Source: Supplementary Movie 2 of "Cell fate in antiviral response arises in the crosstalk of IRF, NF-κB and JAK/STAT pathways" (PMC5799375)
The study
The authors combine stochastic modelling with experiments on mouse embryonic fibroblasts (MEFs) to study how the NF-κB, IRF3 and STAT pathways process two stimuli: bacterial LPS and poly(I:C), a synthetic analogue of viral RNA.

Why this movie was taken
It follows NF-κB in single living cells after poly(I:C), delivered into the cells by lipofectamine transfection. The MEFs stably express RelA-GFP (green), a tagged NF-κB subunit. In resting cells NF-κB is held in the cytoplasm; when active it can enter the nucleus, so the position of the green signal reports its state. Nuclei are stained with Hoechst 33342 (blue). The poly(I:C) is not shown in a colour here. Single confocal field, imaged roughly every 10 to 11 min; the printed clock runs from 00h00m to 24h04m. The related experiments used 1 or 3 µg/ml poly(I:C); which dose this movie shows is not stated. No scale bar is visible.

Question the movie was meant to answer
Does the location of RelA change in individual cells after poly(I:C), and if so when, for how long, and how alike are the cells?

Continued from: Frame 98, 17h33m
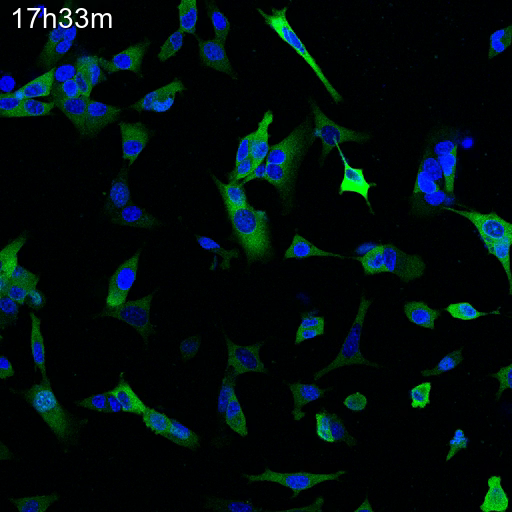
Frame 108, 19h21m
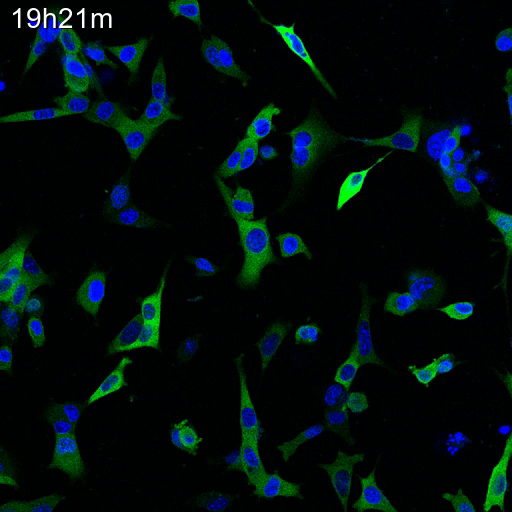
NF-κB is probably now switching off in the fibroblast that first responded around 16 hours. Below the left cluster, its nucleus stays RelA-rich to about 19h00m, but by 19h21m the enrichment is gone and cytoplasmic RelA is prominent. The Hoechst signal stays strong, so export after IκBα recapture fits better than focus loss. A nuclear phase of just over three hours would resemble the late central responder's four, though this rests on the last time points.

Recruitment has not quite ended: a small, slender cell on the right, with RelA even across nucleus and cytoplasm at 17h33m, becomes modestly RelA-rich in the nucleus by 18h06m to 18h27m and holds to 19h11m. Its slow, weak rise suggests a small input, though thinness exaggerates it. The left-cluster first responder remains RelA-positive but is fading, while the right-edge nuclei no longer exceed their cytoplasm. The small enriched cell that left the central responder's group also holds to 19h00m, but crowding then hides it.

The lower-right cell with lobed chromatin breaks into a cluster of RelA-negative chromatin bodies from 18h27m, supporting apoptosis. Small, rounded chromatin bodies also accumulate in the upper-right group, while one neighbour spreads with RelA excluded. The very bright fibroblast reshapes while touching a neighbour, yet keeps RelA cytoplasmic.

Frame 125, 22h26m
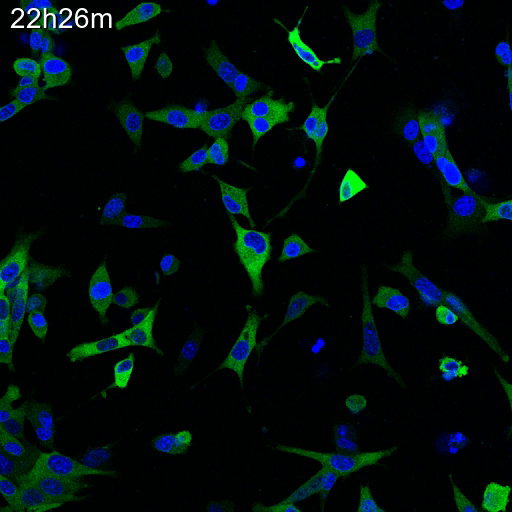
NF-κB has largely returned to its resting arrangement: in most spread cells RelA surrounds a RelA-poor nucleus, and I see no clear new switch. The 16-hour responder completes its shut-off: by about 20h05m its nucleus is strongly RelA-poor with Hoechst still bright, so its nuclear phase lasted little over three hours. The fibroblasts at the end of the upper chain, probably including the late central responder, also exclude RelA throughout, so there is no sign of a second round. IκBα recapture probably now outweighs IKK drive, helped by waning RNA input.

The left-cluster first responder is following slowly: its nuclear RelA declines to about half its early level by 22h26m while Hoechst hardly changes, and the cytoplasm around it becomes easier to see. Residual nuclear RelA elsewhere is modest and mainly in small or compact cells, whose thickness can exaggerate it.

Death continues beside recovery. A small lower-central cell shrinks and breaks up by 20h27m, probably leaving the condensed, RelA-negative chromatin seen from 20h59m. The small late responder on the right and its bright neighbour contract into one blebbed body. The upper-right group opens into a chain of mostly intact, RelA-poor nuclei, with a few condensed bodies beside it.

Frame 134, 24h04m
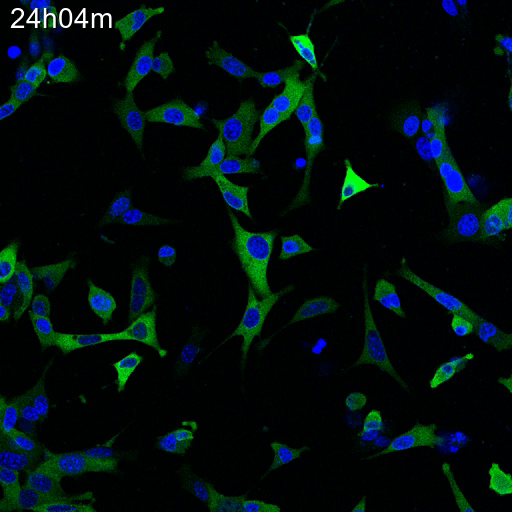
NF-κB ends the movie close to its resting state, and the longest response finishes within it. The left-cluster first responder, RelA-rich since 02h10m to 02h21m, reaches nuclear-cytoplasmic balance by about 23h09m and excludes RelA by 23h53m to 24h04m, while its Hoechst signal is unchanged and RelA gathers in a visible cytoplasmic rim. Focus loss or leakage would not restore that rim, so export with IκBα recapture fits, and this small rounded cell was still alive enough to do it. Its nuclear phase lasted about 21 hours.

Elsewhere RelA surrounds RelA-poor nuclei in most spread fibroblasts, and no clear new switch appears. In the upper chain, a binucleate cell stretches until it meets the spindle-shaped cells beside it, and neighbours crawl together, yet none takes RelA strongly into its nucleus. The blebbed body at the lower right elongates around an intact nucleus by 23h53m, so blebbing was not terminal there; the condensed chromatin bodies elsewhere persist.

Over the day, RelA relocates in a minority of cells, with clear onsets from about 2 to 16 hours and nuclear phases of roughly 3 to 21 hours. Entry is usually quick once begun, so the variable delay probably arises upstream, in RNA delivery or sensing, while duration varies separately.

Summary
At rest, IκB presumably holds RelA in the cytoplasm, and at 00h00m RelA-poor nuclei dominate. Transfected poly(I:C) probably reaches RIG-I/MDA5 and MAVS, which drive IKK to remove IκB; the movie shows only the last step, RelA moving. Nothing convincing happens for two hours. The first clear switch comes at 02h10m to 02h21m and scattered cells follow, but at most about a dozen of roughly 75 nuclei are strongly enriched at once, and most neighbours, even touching ones, stay excluded. New onsets then become rare, with clear late ones at about 11h24m and 16h and a weak, slow one near 18h. Entry usually takes 10 to 30 minutes, so the variable delay probably lies upstream, in RNA delivery or sensing. Shut-off is equally individual, probably through IκBα recapture: a right-edge body returns RelA to its cytoplasm by about 13h, the 11h responder by 15h44m, the 16h responder by about 20h, and the very first responder only at about 23h. Cells keep crawling and dividing; some die. By 24h04m most spread cells are again RelA-excluded.

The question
The movie answers much of it. RelA clearly relocates in individual cells: compare 00h00m with 04h20m, and see the intense spindle responder at 08h41m. Clear onsets range from about 2 to 16 hours. Complete nuclear phases last just over three hours (16h responder), about four hours (11h24m to 15h44m) and about 21 hours (first responder, 02h10m to about 23h09m); the spindle responder's lasts nearly nine before it is buried, perhaps twelve. Cells are very unlike one another: most never visibly respond, and responders differ in timing, strength and persistence. The study's LPS movie gives the contrast: there nuclear RelA rises almost together across the population, peaks at about 50 minutes and is nearly back by two hours, so these fibroblasts can respond alike when the stimulus reaches them alike. With no lipofectamine-only control, unstated dose and unseen RNA, this movie cannot prove poly(I:C) caused each switch or explain non-responders; crowding, focus, migration and death interrupt many tracks.

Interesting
Duration varies about sevenfold and does not simply follow cell shape. Two spread late responders shut off in three to four hours, and one early responder lost its enrichment about three hours after its switch, as it shrank, whereas another small early responder stayed on for 21 hours, fading slowly. RNA-induced translation block (PKR, RNase L) might delay IκBα resynthesis in such cells, or RNA might persist longer. I am confident of the tracks, only modestly of the cause: few cells were followed, and rounding exaggerates nuclear signal. Tracking IκBα and nascent protein synthesis in single cells, with PKR or RNase L knockouts, would test this.

Responders do not visibly recruit touching neighbours; the right-hand responder lay against a RelA-excluded partner for over an hour. Any secreted or junctional signal may be too weak to move RelA, though it could still activate STATs. I am fairly sure of the observation, less of the cause. In the companion movie with labelled poly(I:C), RNA spots gather unevenly on cells, which fits own RNA as the trigger. Following labelled RNA into single responders, a STAT reporter and co-cultures with MAVS-deficient cells would separate own RNA from paracrine signalling.

Fragmented chromatin is RelA-negative, yet shrunken and blebbing cells can re-spread, and one compact cell restored cytoplasmic RelA after 21 hours, so contraction predicts neither NF-κB state nor death. RelA may leak out or be degraded during dying. Confidence is low on the mechanism, since histories are incomplete; a live caspase reporter with lineage tracking would test it.

